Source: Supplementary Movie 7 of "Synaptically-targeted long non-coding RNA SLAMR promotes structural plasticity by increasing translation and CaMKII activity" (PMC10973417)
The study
The authors study a long non-coding RNA, SLAMR, in rodent hippocampal neurons, asking where it goes in the cell, what it binds and what it does. Here they test whether particular stretches of its sequence matter for its behaviour in dendrites.

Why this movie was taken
Cultured rat hippocampal neurons (DIV15) express SLAMR tagged with MS2 hairpin loops, plus the MS2 coat protein (MCP) fused to GFP, which binds the loops so that RNA granules can be seen. Three dendrites are stacked, as labelled: full-length MS2-SLAMR (top), SLAMR lacking nucleotides 92-289 (middle), and SLAMR lacking nucleotides 898-1130 (bottom). The display appears to be inverted greyscale, with signal dark on a light background. Spinning disc confocal imaging, about 1 frame per second for about 5 min (300 frames); playback is 30x real time. Each dendrite segment is 100 µm long. No clock or scale bar is visible, and the direction of the cell body is not marked.

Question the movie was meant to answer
How do the tagged RNA granules behave in each dendrite over time, and does this differ between full-length SLAMR and the two deletions?

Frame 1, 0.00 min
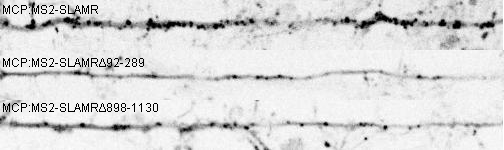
These pyramidal-type dendrites carry RNA made in the nucleus out toward synapses, packed with proteins into granules. In other neuronal RNAs, kinesin and dynein motors haul such granules along dendritic microtubules, whose mixed polarity allows runs both ways, and granules also pause or anchor for long periods. Sequence or folded elements in the RNA recruit the adaptor proteins that link it to motors or anchors, so deleting nucleotides 92-289 or 898-1130 asks whether either stretch helps SLAMR get into dendrites, move or stay put. MCP-GFP marks the RNA by binding its MS2 loops; granules stand out because many GFPs are concentrated there, while unbound MCP-GFP probably contributes to the diffuse signal in the shaft.

At the start, full-length SLAMR packs its dendrite with granules, many merging into large clusters, some sitting at the shaft edge where spines could lie. The Δ92-289 dendrite holds only a few small, separated granules on a faint, thin shaft, and Δ898-1130 is intermediate, with discrete granules along most of its length. The difference fits impaired dendritic delivery or granule assembly, but expression level, RNA stability, dendrite calibre and the choice of a single dendrite per construct could also produce it. One frame cannot yet separate travelling granules from anchored ones.

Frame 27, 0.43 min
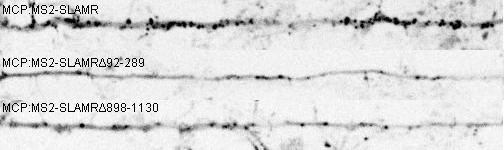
Most SLAMR granules are held in place over these 26 seconds, but motors are already pulling a few along the shaft. In the full-length dendrite the big clusters keep their positions. A granule at the edge of the sparse stretch creeps about 4 µm in 20 seconds and joins the neighbouring cluster, slow enough for repeated short pulls. From 0.32 min another granule leaves the neighbourhood of the central cluster and runs about 10 µm in six seconds, close to 2 µm/s, toward the end of the segment that carries a spine-like protrusion. It passes resident granules without displacing them. That sustained, one-way pace fits kinesin or dynein on microtubules and is too fast for diffusion of so large a particle.

Δ92-289 granules also move. At about 0.12-0.20 min one leaves a loose patch and runs 7 µm in five seconds (about 1.7 µm/s), passing two resident granules, and slows beside the next; a granule then drifts back more slowly toward the two. Loss of nucleotides 92-289 therefore leaves motor transport possible. Δ898-1130 granules hold their sites, and no run is clear there, so anchoring at least survives that deletion.

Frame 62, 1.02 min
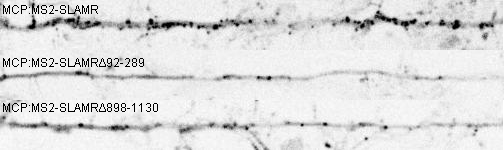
Full-length SLAMR now shows sustained transport running past anchored RNA. The granule already travelling passes the dense RNA at the base of the spine-like protrusion and leaves the segment by 0.55 min; its whole path is about 27 µm at 2 µm/s. Two fainter granules cross the sparse stretch the same way, starting near 0.27 and 0.72 min and covering about 20 µm each at 1.0-1.1 µm/s. A fourth sets off from the region of the central cluster at about 0.85 min. The sparse stretch does not fill because these granules cross without stopping. The large clusters hold their places throughout, so anchored and moving RNA share one shaft. The cell body is unmarked, so this shared direction cannot be called outward or inward.

In Δ92-289, a granule leaves the central group between about 0.5 and 0.63 min, travels 5-6 µm at roughly 0.6 µm/s and parks in the loose patch beyond. A second slides about 2 µm toward the remaining granules near 0.75 min. The group therefore changes shape because granules change places, more than through fading. Δ898-1130 granules stay at fixed sites, so this deletion does not abolish anchoring.

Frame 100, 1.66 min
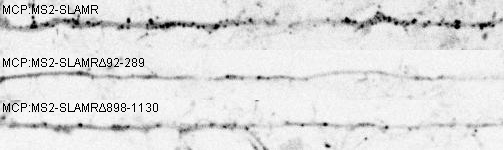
A travelling full-length SLAMR granule now passes straight through a resident RNA pool. The granule that set off near the central cluster keeps going toward the protrusion end, reaches the dense RNA at the base of the first spine-like protrusion at about 1.15 min, comes out on the far side as a compact spot at 1.18-1.25 min and leaves the segment. Its path since 0.85 min is about 25 µm at 1.1 µm/s, so motor transport explains the brief spot and a focus shift does not. The pool stays at the base, and RNA in the protrusion persists and resolves into a separate spot, so that site looks like a lasting reservoir that need not capture what goes by.

In Δ92-289, one of the two compact central granules departs. Between about 1.23 and 1.37 min it slides past the other and parks 5-6 µm away, near the loose patch, moving about 0.6 µm/s. Its old site weakens because the granule has moved. A fainter granule then crosses about 18 µm of the thicker stretch at roughly 1.7 µm/s, in the opposite direction. Δ898-1130 keeps its granules in place, including in its thin, sparse stretch.

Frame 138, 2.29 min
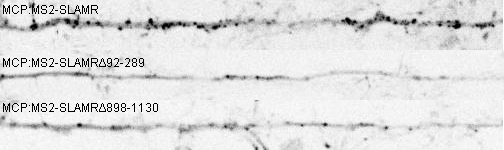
Full-length SLAMR granules now travel against the earlier direction of traffic or enter from the other end, while the large pools stay tethered. Near the far end of the segment a granule creeps about 2.5 µm outward at roughly 0.2 µm/s and disappears past the edge by about 1.9 min. At about 2.0 min another granule enters from that edge, covers about 8 µm in ten seconds (0.7-0.8 µm/s) and merges with the dense cluster there at about 2.2 min. A few seconds later a granule begins to separate from the opposite side of the same cluster. It may be the same granule passing through or an exchange for a resident one, which this resolution cannot tell apart. Near the first protrusion, a faint granule edges about 4 µm toward the RNA pool at its base over some 25 seconds, at a pace that suggests interrupted pulls.

In Δ92-289, the granule parked between the loose patch and the central group stays there, and a few small granules appear within the group. Its dense patch in the thicker stretch looks more beaded. Δ898-1130 keeps its granule pattern with no clear run.

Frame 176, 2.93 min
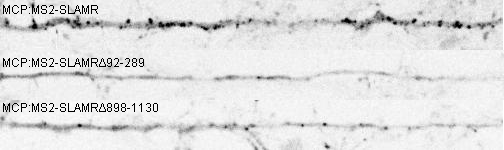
Full-length SLAMR granules are leaving a tethered cluster and also travelling long distances past others. The granule that began separating from the dense cluster finishes its move by about 2.5 min, settling about 3 µm away beside a resident one as a stable pair. At 2.83 min another emerges on the side facing the segment's far end. It moves about 2 µm in three seconds (0.6 µm/s) and then stops beside the cluster, which barely changes. Meanwhile, from about 2.5 min, a granule enters at the first-protrusion end, passes the pool at that protrusion's base and reaches the central cluster by 2.91 min, about 31 µm at 1.3 µm/s. Its direction is opposite to the early runs, so this dendrite carries RNA both ways, as mixed microtubule polarity or alternating motors would allow.

In Δ92-289, the compact granule at one end of the central region leaves between about 2.3 and 2.5 min, travelling 7 µm at roughly 0.55 µm/s to the edge of a sparse gap. That departure explains why its old site fades. Another drifts about 4 µm the other way, past one resident granule to the site of a second. Δ898-1130 granules keep their sites, with no clear run.

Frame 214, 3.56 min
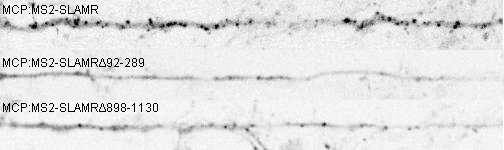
Δ898-1130 now shows that SLAMR without nucleotides 898-1130 can ride motors in both directions and then be anchored. From about 3.06 min one granule runs about 23 µm toward the thicker end of the segment at 1.2 µm/s. From 3.18 min a second enters at that end and runs about 20 µm the other way, crossing the first near 3.3 min. It slows for a few seconds against a resident granule, passes it at about 3.48 min and stops some 3-4 µm beyond. The new granule beside the resident one is therefore an arrival from far away. The other granules hold their sites.

Full-length SLAMR is also in transit. The granule that had just left the dense cluster drifts back about 2 µm in 20 seconds and rejoins it by 3.27 min, so release can be temporary. Near the first protrusion, a granule at about 3.1 min moves from the segment end toward the pool at 0.8 µm/s and merges with it or passes through. Later two granules run 9 and 12 µm in the same direction at 1.6-2 µm/s. In Δ92-289 the two compact granules weaken, one apparently splitting near 3.1 min, with bleaching contributing.

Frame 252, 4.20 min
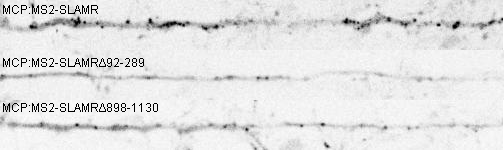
Full-length SLAMR again sends a granule at high speed through its sparse stretch. From about 3.95 min it runs toward the first-protrusion end, covering about 21 µm in ten seconds (2 µm/s), and by 4.12 min it is lost among the granules of the central region. A second travels the same way beside the large clusters beyond the sparse stretch, about 8 µm at 0.7 µm/s, between roughly 4.0 and 4.2 min. A third creeps about 4 µm in that direction earlier, near 3.6-3.7 min. The RNA pool at the first protrusion's base keeps its position, and beads in the central cluster only shift against one another by a micron or so, so most RNA stays anchored while single granules go by.

In Δ92-289, a granule runs about 12 µm along the thicker stretch near 3.6 min at 1.6 µm/s. The two compact central granules look sharper by 4.20 min as one settles about a micron closer to the other, so local movement as well as focus explains their changing look. In Δ898-1130, the granule that recently arrived stays parked beside the resident one and wavers by about a micron, a transition from transport to anchoring, while the others hold their sites.

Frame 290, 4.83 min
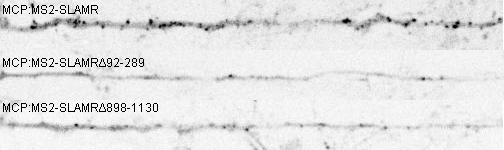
Full-length SLAMR has another long run: from about 4.25 to 4.45 min a granule covers 22 µm at 2 µm/s toward the first protrusion. It matches the speed and path of the granule that entered the central region shortly before, so it is probably the same one resuming view, which would make the journey more than 50 µm in half a minute. Near the far end, a granule probably enters from the edge, covers about 7 µm in a few seconds and parks near the dense cluster by 4.25 min, where it stays. On the cluster's other side, at 4.67-4.70 min, a compact granule stretches, hops 2 µm in two seconds and stops against it. Motor runs can thus end in anchoring at occupied sites.

In the thinner stretch of Δ92-289, two faint bodies about 2 µm apart converge near 4.4-4.5 min into one denser granule that stays put. In the thicker stretch another granule runs about 10 µm at 0.6 µm/s. In the central group, a faint spot crosses to the neighbouring patch at about 4.6 min as one compact granule vanishes, so that granule probably moved there, and the other slides away slowly. Δ898-1130 granules, including the recent arrival, stay.

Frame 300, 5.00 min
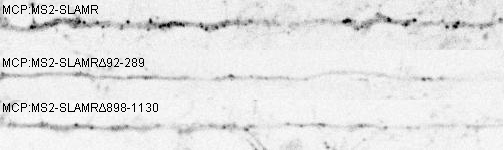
An anchored full-length SLAMR granule is released and carried away. It had been parked about 3 µm beyond the dense cluster near the far end of the segment. After 4.82 min it sets off away from the cluster, covering about 6 µm in four seconds (about 1.4 µm/s), and it stretches slightly along the shaft while moving. It reaches a spot at the segment's edge, which brightens for one frame and then dims, so it has probably gone past the edge. That steady, one-way pace suits kinesin or dynein on microtubules and not diffusion. The unmarked cell body leaves its direction, and so the likely motor, open. The dense cluster hardly moves, so a granule can be released within a few microns of RNA that stays tethered.

Δ92-289 RNA is moving at the same time. In its thicker stretch a granule runs about 10 µm toward the thicker end in the last 12 seconds, at roughly 0.9 µm/s, passing through a dense patch. Removing nucleotides 92-289 therefore does not prevent motor runs. Most Δ898-1130 granules stay at their sites, with no run in these few seconds.

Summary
Dendrites carry SLAMR RNA in protein-packed granules, seen here through MCP-GFP bound to their MS2 loops. In another neuronal reporter RNA, about half the granules stay still over a minute while the rest run in either direction (PMC6639396). Here too, most granules are anchored at any moment, and from 0.00 to 5.00 min the full-length dendrite keeps its large pools and the sparse stretch between them. Single granules nevertheless travel far past them, mostly at 0.7-2 µm/s, as kinesin or dynein would carry them. Full-length examples include about 27 µm at 0.3-0.55 min, 25 µm at 0.85-1.25 min, 31 µm the other way at 2.5-2.9 min, and 21 and 22 µm at about 3.95 and 4.25 min. Δ92-289 granules run 5-18 µm in both directions throughout the movie, and several sites fade because granules leave them. Δ898-1130 is steadiest, but at 3.06-3.55 min two granules cross in opposite directions over about 20 µm each, and one then parks for the rest of the movie. Shaft signal falls by roughly half, probably mainly through bleaching.

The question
The movie answers this largely for behaviour and only weakly for differences. Granules in all three dendrites anchor, release, run both ways and anchor again, so neither deletion abolishes granule formation, anchoring or motor transport. In a companion movie all three constructs also make long runs, while a dendrite with MCP alone shows neither granules nor runs. Long runs here are most frequent for full-length, fewer for Δ92-289 and rare for Δ898-1130, but more granules give more chances, and one dendrite each cannot support a rate difference. RNA load is highest for full-length in both movies, but the order of the two deletions reverses between them (Δ898-1130 above Δ92-289 here), so their relative load is not a reliable effect. Expression, RNA stability and calibre could all contribute. An MS2-only RNA control matters, since that reporter moves in dendrites too (PMC6639396). Kymographs from many cells, normalised to RNA level, are needed.

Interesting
Full-length RNA persists at the base of a spine-like protrusion while a granule runs straight through at about 1.15 min and another heads into it at about 3.1 min. The pool could be a local store that passing granules only sometimes join. Confidence is high for passage, low for exchange. Photoactivating RNA in the pool, with a synaptic marker, would test it.

Moving and anchored granules share the same few microns. A full-length granule leaves a cluster at 2.83 min and returns by 3.27 min, another leaves its parking site at 4.82 min, and a Δ898-1130 granule slows at a resident one before parking just beyond. Anchoring may therefore be decided granule by granule, perhaps with preferred stopping places beside other granules. Confidence is moderate. Two-colour imaging with motors and microtubules, with acute motor inhibition, would test this.

Δ92-289 granules in the central group change places often, whereas most Δ898-1130 granules keep their sites for five minutes. Nucleotides 92-289 might help retain granules at a site. Confidence is low, from one dendrite each. Dwell times at matched expression would test it.

